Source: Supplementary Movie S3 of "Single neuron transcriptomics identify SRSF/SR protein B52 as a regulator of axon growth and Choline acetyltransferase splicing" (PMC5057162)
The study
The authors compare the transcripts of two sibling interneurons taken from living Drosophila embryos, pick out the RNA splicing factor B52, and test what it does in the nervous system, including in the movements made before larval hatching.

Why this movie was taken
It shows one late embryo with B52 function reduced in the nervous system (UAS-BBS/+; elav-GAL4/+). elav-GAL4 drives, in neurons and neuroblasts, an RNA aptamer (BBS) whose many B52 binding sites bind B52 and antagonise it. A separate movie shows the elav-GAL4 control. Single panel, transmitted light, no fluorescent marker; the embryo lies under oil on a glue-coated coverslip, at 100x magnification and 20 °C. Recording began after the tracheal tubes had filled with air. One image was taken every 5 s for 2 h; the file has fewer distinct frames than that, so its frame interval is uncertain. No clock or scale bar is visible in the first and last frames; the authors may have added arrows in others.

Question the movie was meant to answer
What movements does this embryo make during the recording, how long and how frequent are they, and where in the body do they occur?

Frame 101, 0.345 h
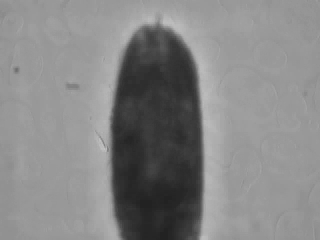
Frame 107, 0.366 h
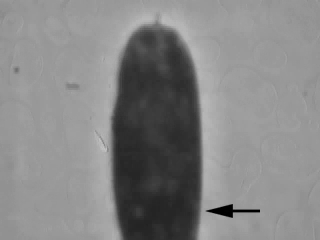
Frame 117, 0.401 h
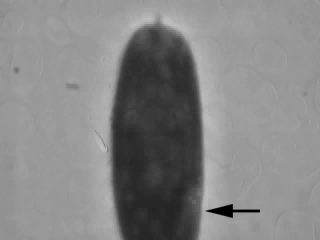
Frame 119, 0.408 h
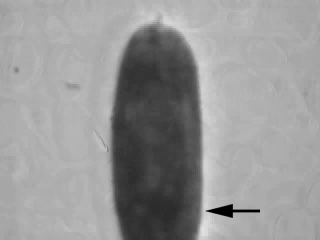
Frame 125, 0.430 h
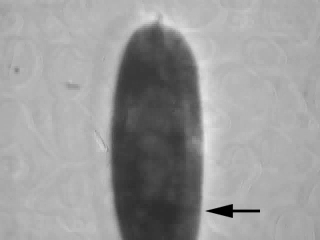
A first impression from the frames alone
Some 'unilateral' twitches have a small partner on the other side, so left-right coupling may be weakened and not absent. Seen: at 0.225 h the arrowed shoulder is deeply indented, but the other shoulder also shows a shallow step. At 0.239 h both draw in with the deeper side reversed, and at 1.648 h a small step lies opposite. At 0.789 and 1.472 h almost nothing happens opposite. Inference: asymmetry looks graded, as if a shared command reaches the two sides with unequal strength. Passive pulling on the opposite wall through fluid or cuticle could also produce the shallow step.

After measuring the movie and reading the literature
Some one-sided twitches also move the other side
In this fly embryo some twitches called one-sided also draw in the opposite flank, but in three clear cases at a spot nearer the head tip, and the outline cannot show whether that side is contracting or only being pulled.

What cannot be settled comes first. Telling an active shallow side from one that is merely pulled needs a muscle reporter, and the delay between sides needs faster sampling; this outline movie, at about 12.6 s per frame for twitches under 10 s, offers neither. The test for distinct one-sided and two-sided groups gave opposite answers at different windows. The cause is therefore untested.

Just before hatching, fly embryos pass from isolated twitches to body waves that use both sides together. The source paper reports that lowering B52 in neurons prolongs twitching, and defines short twitches as one-sided, although the Fig 5 legend says only that they often are. The first reader saw that some also dent the opposite shoulder and proposed a command of unequal strength on the two sides.

The opposite dent is real. At frame 67 the left flank moves in 6.4 px and the right 2.4 px; at 471, 3.8 and 2.8 px; quiet noise is 0.16-0.35 px. Frame 227 is one-sided. Frame 421, offered as a clean one-sided example, has a 2.9 px partner. At 71 both sides move at one level, but which is deeper depends on the threshold.

By a fixed rule, 12 of 27 events have no measurable partner, 10 have one at about the same level, 3 have one further forward and 2 further back. The three forward cases are 67, 421 and 471, always deep on the left with the right step about 20 px nearer the head tip. Directly opposite, the wall moves 0.6 px or less, so they are poor evidence for one command shared by left and right of a segment. The ten level cases would fit it, but also fit ordinary two-sided contractions or passive pulling.

Passive pulling is not excluded: among ten left-led events deeper leaders tend to have deeper partners, and the head shifts sideways at 67. It is not obligatory, since 227 and 471 are equally deep with partners of 0.6 and 2.8 px, and simple head retraction is too small. I first explained the forward partners as a head pinch; the two anterior bands do not move together across events, which counts against it.

Nothing links this to B52. The control embryo also mixes kinds: 5 of 12 one-sided, 6 level, none forward, a difference chance could give. BBS embryos have unchanged axon scaffolds and muscle innervation in Fig 3.

The nearest known result is the normal stage of unilateral twitches with head pinching. What remains new is a small descriptive count in one embryo.

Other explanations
1) Passive bending or pulling through cuticle and fluid. FOR: left-led partner depth tends to rise with leader depth (rho 0.64, n=10); in 67 head texture shifts 2.6 px towards the indented side; the flank behind the indentation bulges out 0.6-1.1 px in 67, 227, 421 and 471. AGAINST: 227 v 471; simple backward retraction would need about 3-4 px (resting slope 0.66-0.79) while head texture moved 0.2-0.4 px axially; in 421 and 471 it moved only 0.4 and 0.8 px sideways. The registration is noisy. Not excluded. Probability 0.28.
2) The reader's model: one command reaching left and right with graded strength, coupling weakened by B52 loss. FOR: 10/27 level-matched partners, several unequal; the index is one continuous group at windows of +/-10 rows or more. AGAINST: the three frames 67, 421, 471 are 20 px off level; 12/27 have no measurable partner; the control has 6/12 level partners and 5/12 one-sided, so no B52 effect on coupling is shown. Probability 0.17.
3) Independent left and right twitches falling in one frame. FOR: coarse sampling. AGAINST: left-63/right-42 recurs three times. Probability 0.08.
4) Edge-detection or compression artefact. AGAINST: far above quiet noise, present at four thresholds, visible by eye. Probability 0.02.

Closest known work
Nearest, opened: PMC10713690. Wild-type embryos pass from brief unilateral twitches with sporadic head pinching to bilateral peristalsis; puc and JNK-activated embryos stay in the first stage. Same: stage, twitch type, uncoordinated phase extended by a nervous-system change. Differs: gene; side-specific muscle kymographs; no left-right depth ratio in the passages read. Left as new: only the count of opposite-side partners in one B52-depleted embryo and their forward offset in 3/27.
PMC4637366 (opened): isolated larval CNS shows bilaterally asymmetric motor activity, measured as left-right difference, concentrated in T3 and anterior abdomen. Differs: larva, CNS calcium.
PMC8856706 (opened): EL interneurons and Eve needed for left-right symmetrical crawling posture. Differs: larval crawling.
PMC3616270 (abstract only): left and right contract together in crawling waves. PMC9199175 (abstract only): larval body mechanics.

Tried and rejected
- Two distinct groups (the reader's own refutation): supported only at +/-5 rows, not at +/-10, +/-20 or any level. My first draft leaned on the +/-5 result; withdrawn.
- Head pinch as the source of the forward partner: anterior left and right bands do not co-vary (r -0.25 in 27 events; -0.78 in 12 control events), so downgraded.
- Keeping every second frame, as in the control: 29 roll-corrected events, 12 one-sided, 11 level, 4 forward, 2 back; one group at every window. Roll correction at full sampling: 32 events, 15, 12, 3, 2; it prefers two groups at +/-5 and ties at +/-10. So counts are stable and the group test is not.
- Backward head retraction: too small. Head-texture registration: noisy, poor or extreme fits at 213 and 502.
- Event counts against Fig 5A: not attempted; 571 of about 1440 expected frames.
- Control events lie mostly at rows 38-50 with a different taper, so its index is not directly comparable; tracing fails at hatching (after about frame 700).
- Ten literature searches: none returned a paper on left-right depth of embryonic twitches.

